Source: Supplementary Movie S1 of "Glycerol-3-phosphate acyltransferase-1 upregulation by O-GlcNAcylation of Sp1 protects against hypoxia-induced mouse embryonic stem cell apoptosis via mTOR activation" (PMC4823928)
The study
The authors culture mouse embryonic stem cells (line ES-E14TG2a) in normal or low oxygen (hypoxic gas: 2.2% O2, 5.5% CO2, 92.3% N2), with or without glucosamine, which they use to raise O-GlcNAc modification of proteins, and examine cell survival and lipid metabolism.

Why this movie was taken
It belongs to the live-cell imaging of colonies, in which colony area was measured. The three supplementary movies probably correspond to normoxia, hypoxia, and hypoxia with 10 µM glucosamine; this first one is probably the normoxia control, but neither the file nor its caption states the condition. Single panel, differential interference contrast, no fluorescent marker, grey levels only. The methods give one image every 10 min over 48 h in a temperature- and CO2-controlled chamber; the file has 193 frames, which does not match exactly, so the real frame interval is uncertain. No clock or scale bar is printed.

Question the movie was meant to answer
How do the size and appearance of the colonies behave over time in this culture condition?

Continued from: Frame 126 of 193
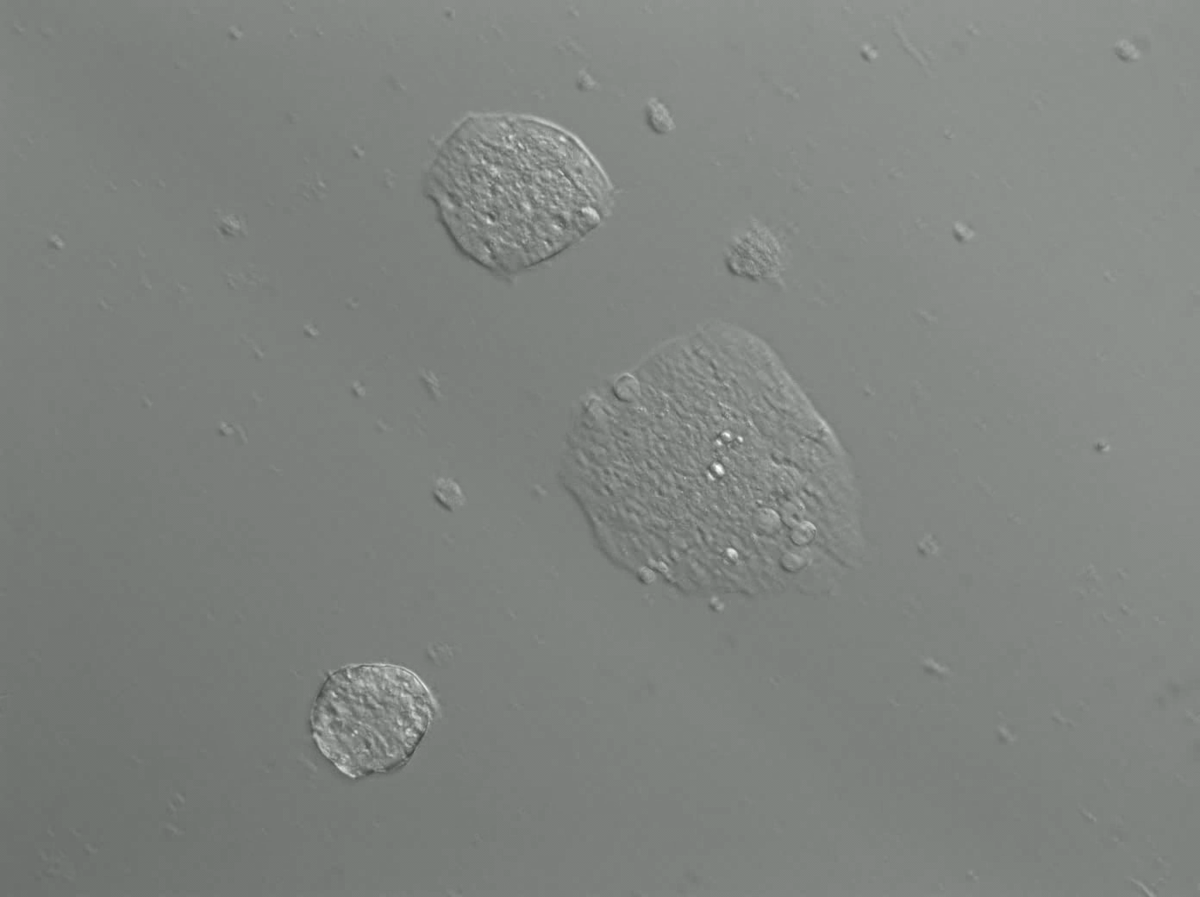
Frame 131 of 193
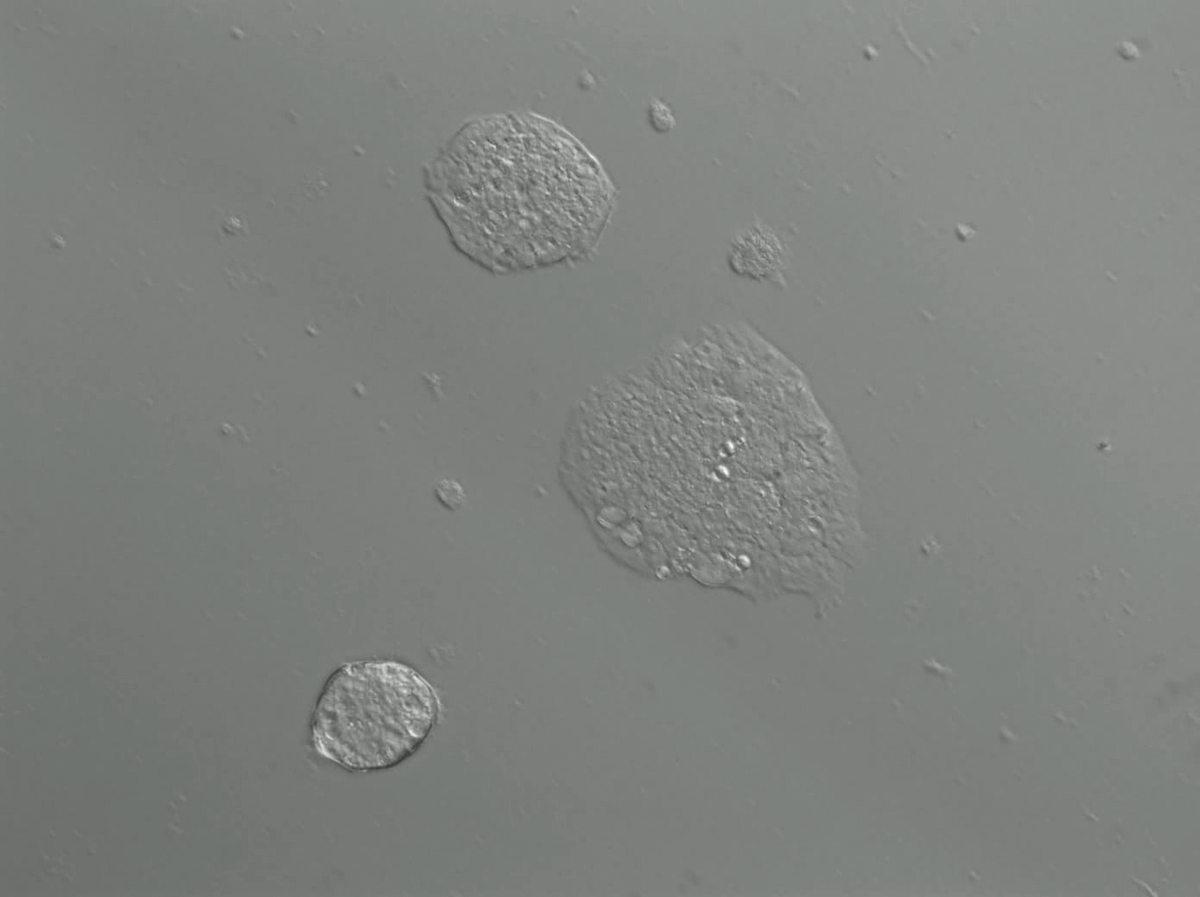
Another cell in the spread colony divides, here with its elongation caught beforehand. Near the flank facing the lower colony, a smooth oval outline elongates at frame 130, and by frame 131 two similar-sized bodies lie end to end in its place. One frame, about 10 to 15 minutes, suits anaphase elongation and cytokinesis, when an actomyosin ring pinches the cell; smooth, low-contrast bodies also look unlike the highly refractile fragments farther inside. Size alone would be weak evidence, because stem cells at the edge of a 3D colony can divide into unequal daughters (PMC8349555). The rounded cells on the upper and lower outer flanks fade into the sheet by about frame 129, consistent with re-spreading after mitosis.

The bright central bodies persist without flattening, as expected of apoptotic debris, and more bright bodies lie along the base. A small body just outside the basal margin disappears by frame 130 as the edge bulges there, so it was either overrun or detached. The outer basal corner becomes ragged, but total area hardly changes.

The upper colony rounds off its points, while the lower one absorbs its basal bulge and draws out a small corner, still domed: tension and adhesion are reshaping both without obvious growth.

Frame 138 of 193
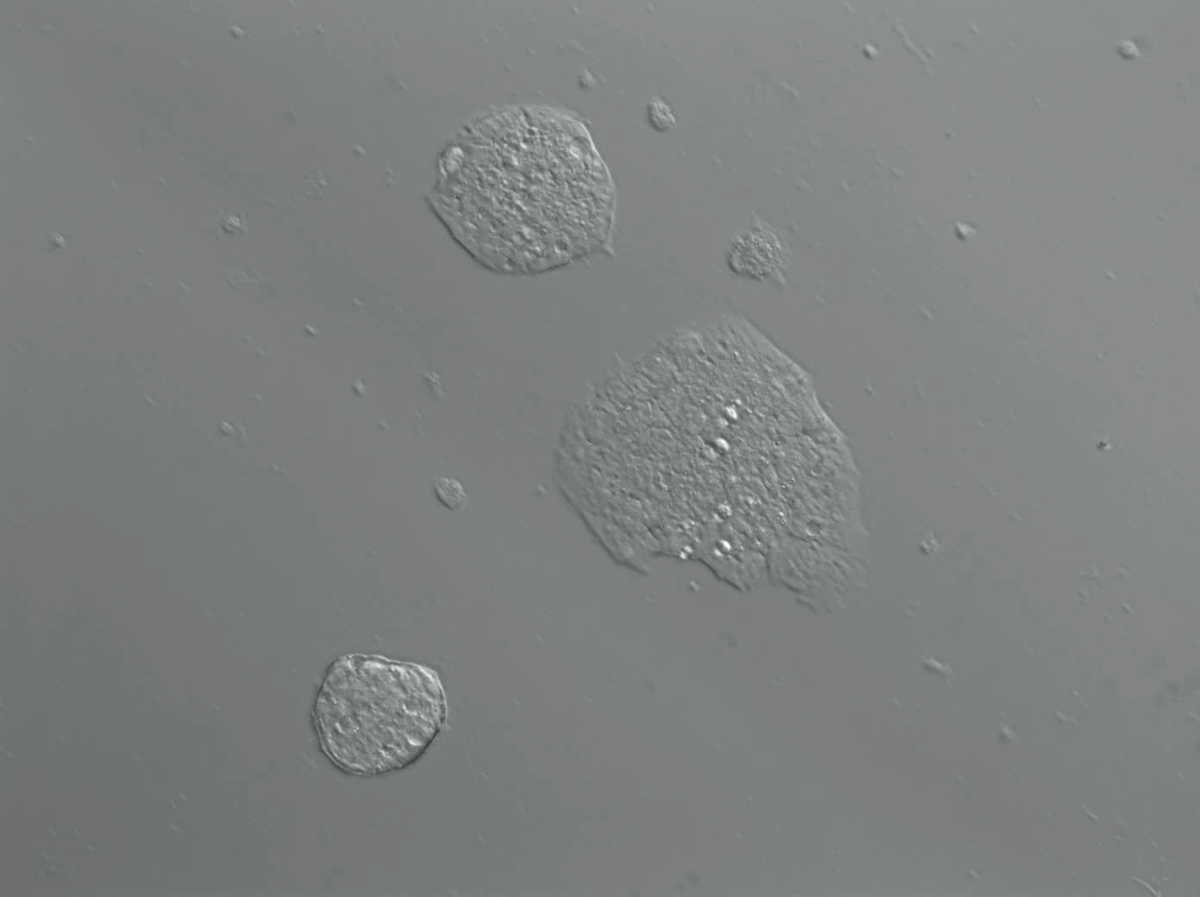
The spread colony divides at its upper edge while its base loosens. An elongated bright body near the upper margin at frame 134 is two round cells at frame 135, and a single bulge on the margin at frame 135 is two spheres at frame 136 that largely flatten by frame 138; both sequences fit division, though no furrow is resolved. At the base, cells round up or ruffle from frame 132, and by frame 138 the margin has drawn in to a ragged notch lined with bright debris, beside a broadened flat lobe at the outer corner, so adhesion to the dish probably weakens locally. New bright bodies appear near the notch at frame 137, suggesting further death, and a small body lies just outside from frame 136, perhaps shed debris. The central debris has moved about a cell diameter away from the base, suggesting that living cells move and carry it. Area barely changes.

The pair at the flank facing the lower colony merges into the sheet by about frame 133, supporting division and daughter re-spreading.

The upper colony shows rounded bodies near its flanks and pulls out a basal point. The lower colony's flank bulge at frame 132 is reabsorbed one frame later; it becomes angular but stays domed while gaining roughly a tenth or more, the largest relative growth of the three.

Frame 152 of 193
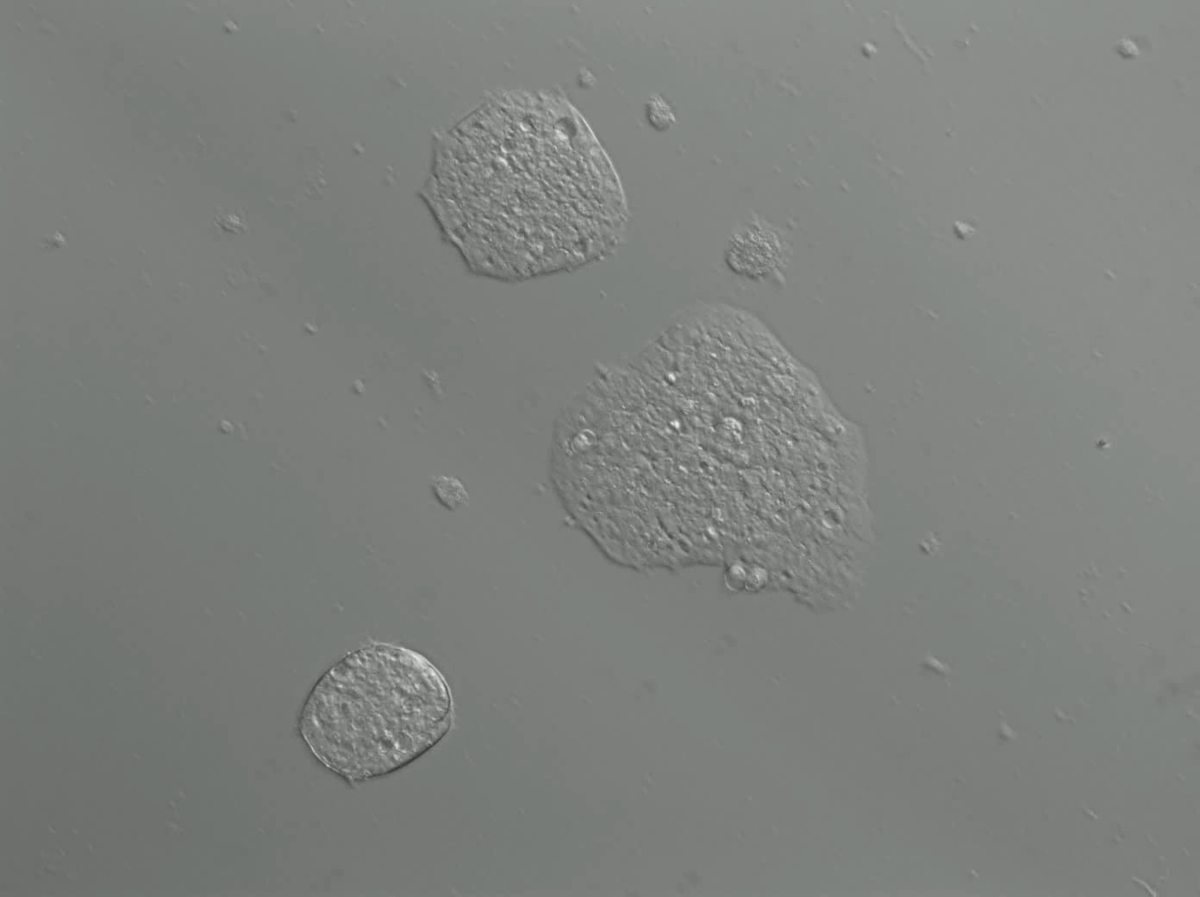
The two smaller colonies now grow fastest. In roughly 2 to 3.5 hours each gains nearly a fifth in footprint, about what an 11 to 14 hour cycle could supply, perhaps helped by slight flattening, while the spread colony gains just under a tenth. The lower colony throws out round blebs or cells on its upper edge at frame 140, at its base at frame 146 and on its flank at frame 147, reseals within about three frames each time, and ends as a larger, still domed oval with a few fine protrusions. The upper colony loses some edge relief and keeps a large round inclusion near its outer flank throughout, probably a vacuole or engulfed cell.

The spread colony repairs its base: the notch fills and smooths while the bright debris, both basal and central, largely disappears by frames 149 to 152, probably shed or engulfed and digested by neighbours. The basal damage was therefore local and reversible. A large round cell bulges from this margin at frames 150 and 151 and is two similar-sized spheres at frame 152, a one-frame change that fits division, though no furrow is seen and blebbing remains possible. A ring-like inclusion, perhaps a vacuole, persists near the outer flank.

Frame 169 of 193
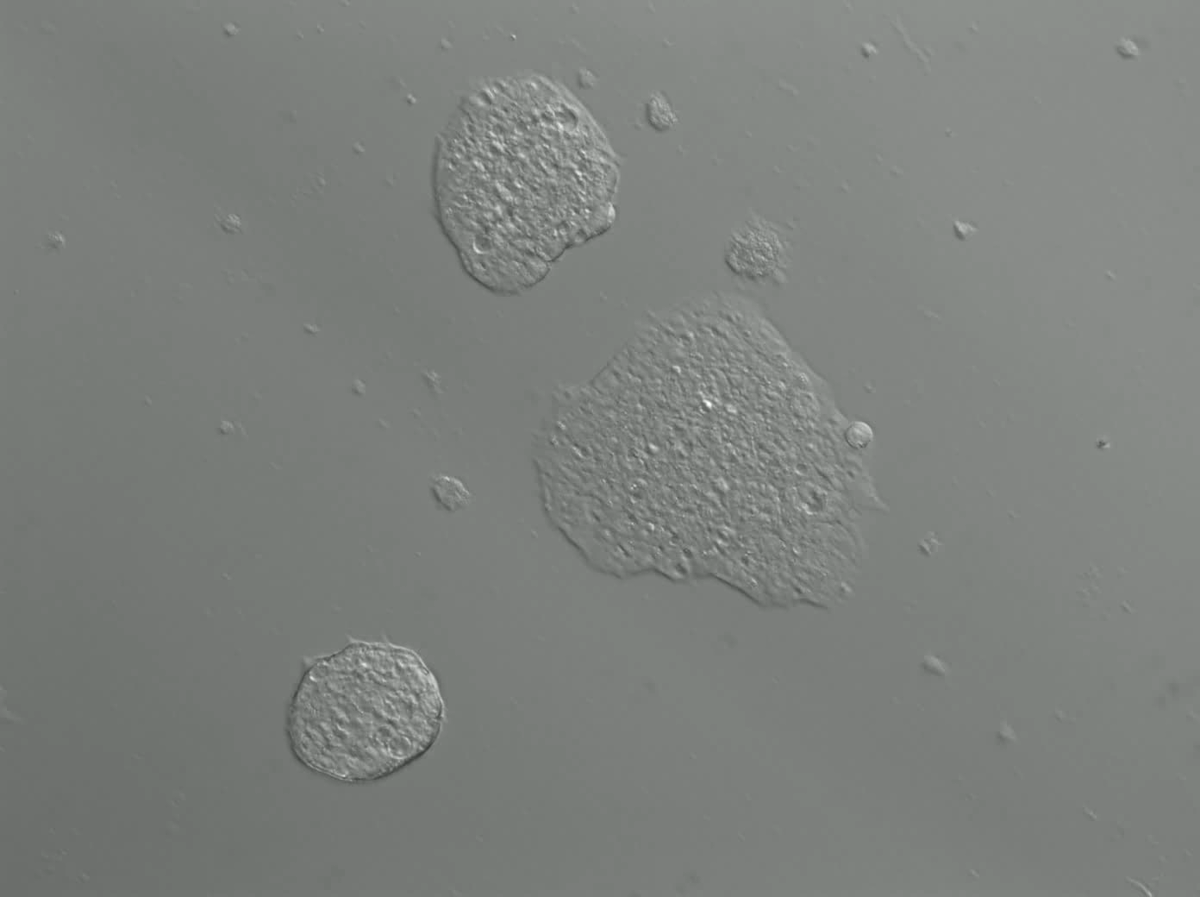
The upper colony nearly stops expanding and pulls itself together, probably because cortical contraction and cell rounding briefly outweigh adhesion to the dish. From about frame 161 its flank facing the spread colony becomes knobbly, retracting into a notch by frame 169. The colony narrows and lengthens with little net area gain, so part of its previous expansion was probably reversible flattening. Another round inclusion, clear by frame 161 near its base, may be a vacuole or engulfed cell.

The spread colony gains about an eighth. Its basal pair is gone by frame 155. A single round cell on its inner flank at frame 160 is two at frame 161, and these are gone by frame 166, which fits division and re-spreading daughters, with blebs still possible; round cells also appear briefly on the outer flank at frames 164 to 168. One smooth sphere on that flank behaves differently: it persists from about frame 155 to 169, roughly 2 to 3.5 hours, long for normal mitosis, so extrusion, death or mitotic delay is more likely.

The lower colony reabsorbs a basal bleb, present from about frame 163, by frame 169, staying domed with little growth.

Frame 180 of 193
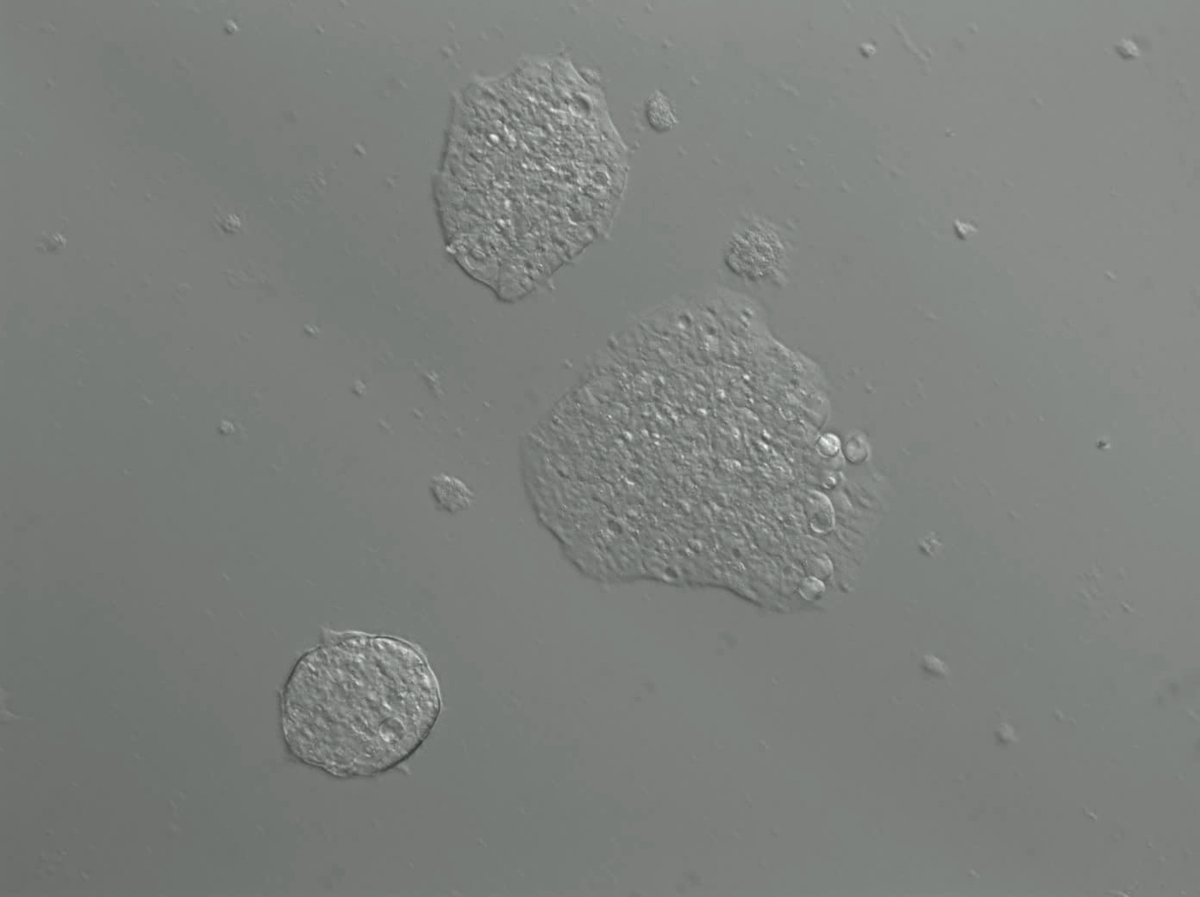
The spread colony's outer flank is losing its even epithelium-like edge, probably because contraction and cell rounding locally overcome cohesion. Inside the sheet near that flank, round cells at frame 173 give way to small close groups at frames 174 to 175, which fits division or fragmentation. Rounded cells join the persistent sphere at frames 175 to 176, the margin bulges at frame 178, and by frame 180 a row of spheres of unequal size lines it. A thin, flat fringe remains beyond them, so the thicker cell mass has drawn back while some cells stay adherent. Mitotic rounding could contribute, but the clustering and varied sizes make blebbing, extrusion or death likely too. After frame 178 the long-lived sphere cannot be told apart from its neighbours: by frame 180 a bright body and a granular, low-contrast one lie side by side, and either could be it. Meanwhile the flank facing the lower colony advances slightly, so net area rises only a few percent.

The upper colony fills its notch by frame 175, so that retraction was reversible, then tapers at its base and becomes angular above while enlarging slightly. The lower colony bulges at one flank at frames 173 to 175, recovers by frame 176 and stays domed around a large round inclusion, probably a vacuole.

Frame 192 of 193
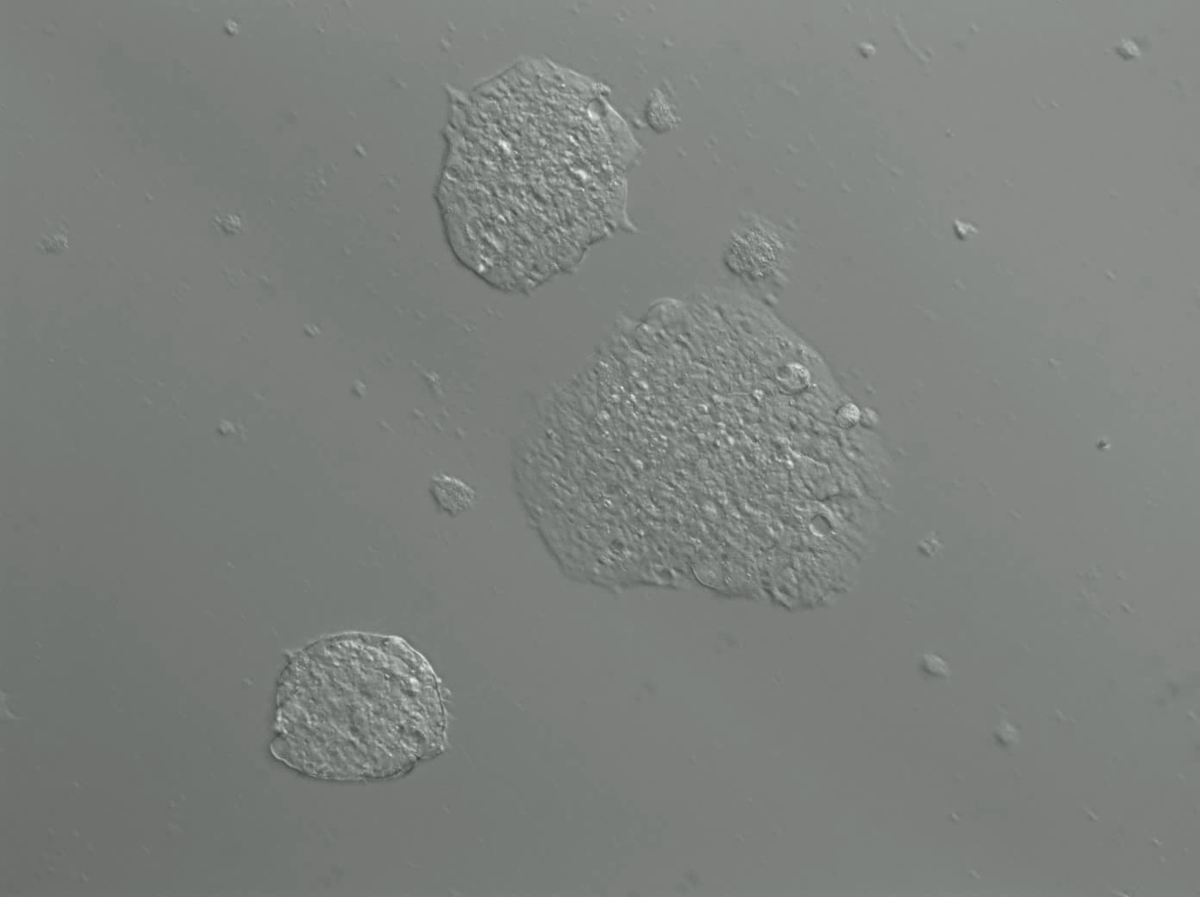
The spread colony repairs its outer flank, so the row of rounded cells there was mostly a reversible loss of cohesion rather than the start of breakdown. Most of the spheres are gone by frames 183 to 186, the thicker cell mass reoccupies the thin fringe, and the notch above fills, leaving a continuous convex margin with about a tenth more area. Returning cells probably rebuild cadherin junctions and re-spread on integrin contacts. The rounding then moves to the base: several spheres crowd the outer basal corner at frames 187 to 189 and settle by frame 190. One bright, granular body with a smaller, shrinking companion stays at the outer edge, which favours dead or extruded cells there, and the ring-like inclusion farther down persists. By frame 192 a new rounded cell and a marginal bleb appear, so the cycle of rounding continues.

The upper colony withdraws its tapered base but grows sharp points joined by concave edges, as expected where adhesions resist contraction; its area changes little. The lower colony bulges above at frames 184 to 186, roughens from frame 188 and gains about a seventh, still domed. All three thus remain cohesive late in the recording.

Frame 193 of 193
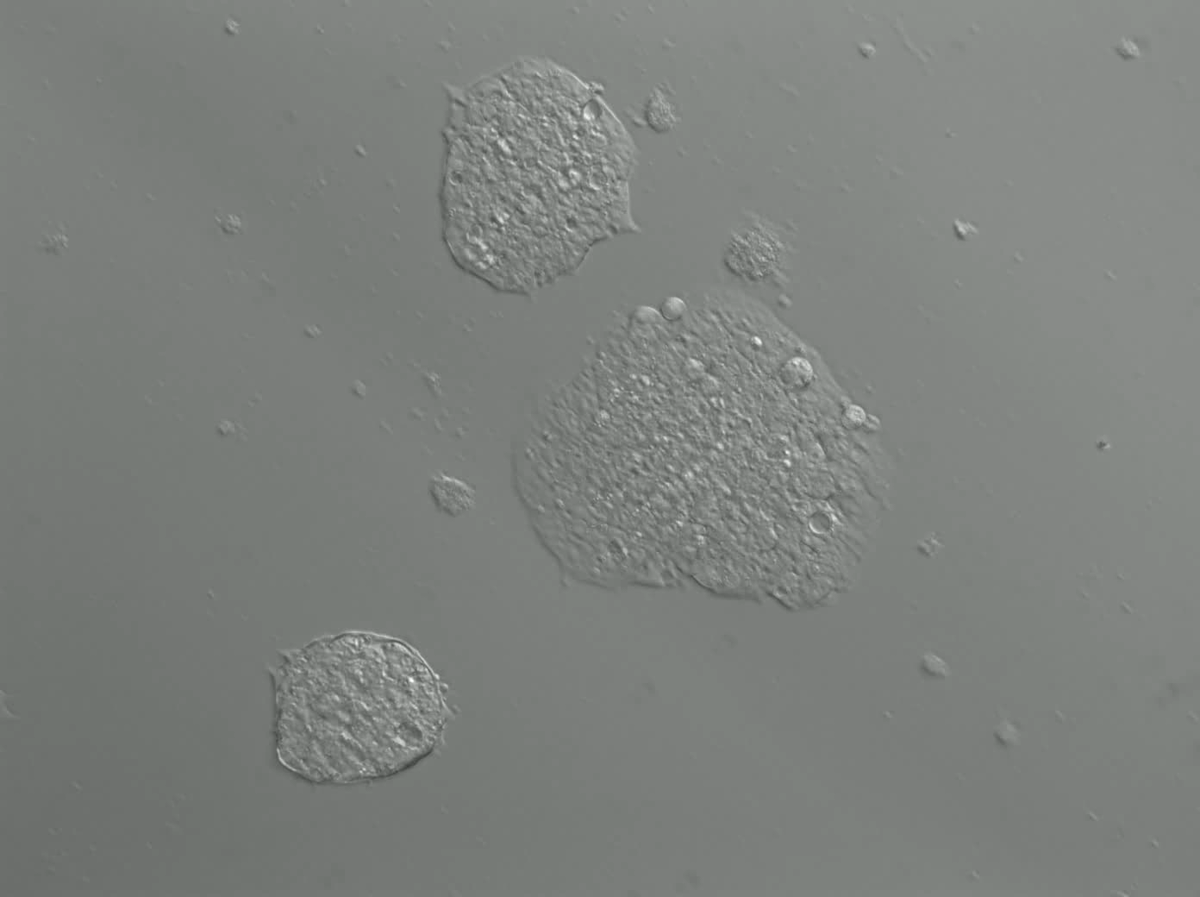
The spread colony is still renewing its cells as the recording ends. Where one low bulge sat on its upper margin, two smooth spheres of similar size now lie side by side. A one-to-two change within a single frame, roughly 10 to 15 minutes, fits a cell completing division, though no furrow is seen and paired blebs remain possible. The rounded cell on its upper outer flank, the bright granular body at the edge and the ring-like inclusion all persist, so probable death continues beside proliferation.

The lower colony reabsorbs its basal corner bleb, and the upper one smooths several points while one basal-flank point still holds. No area changes appreciably.

Over the whole movie, all three colonies enlarge and stay cohesive: division and spreading outpace loss, and edge damage is repaired. This suits a normoxia control but cannot identify the condition, and footprint alone cannot separate cell number from flattening.

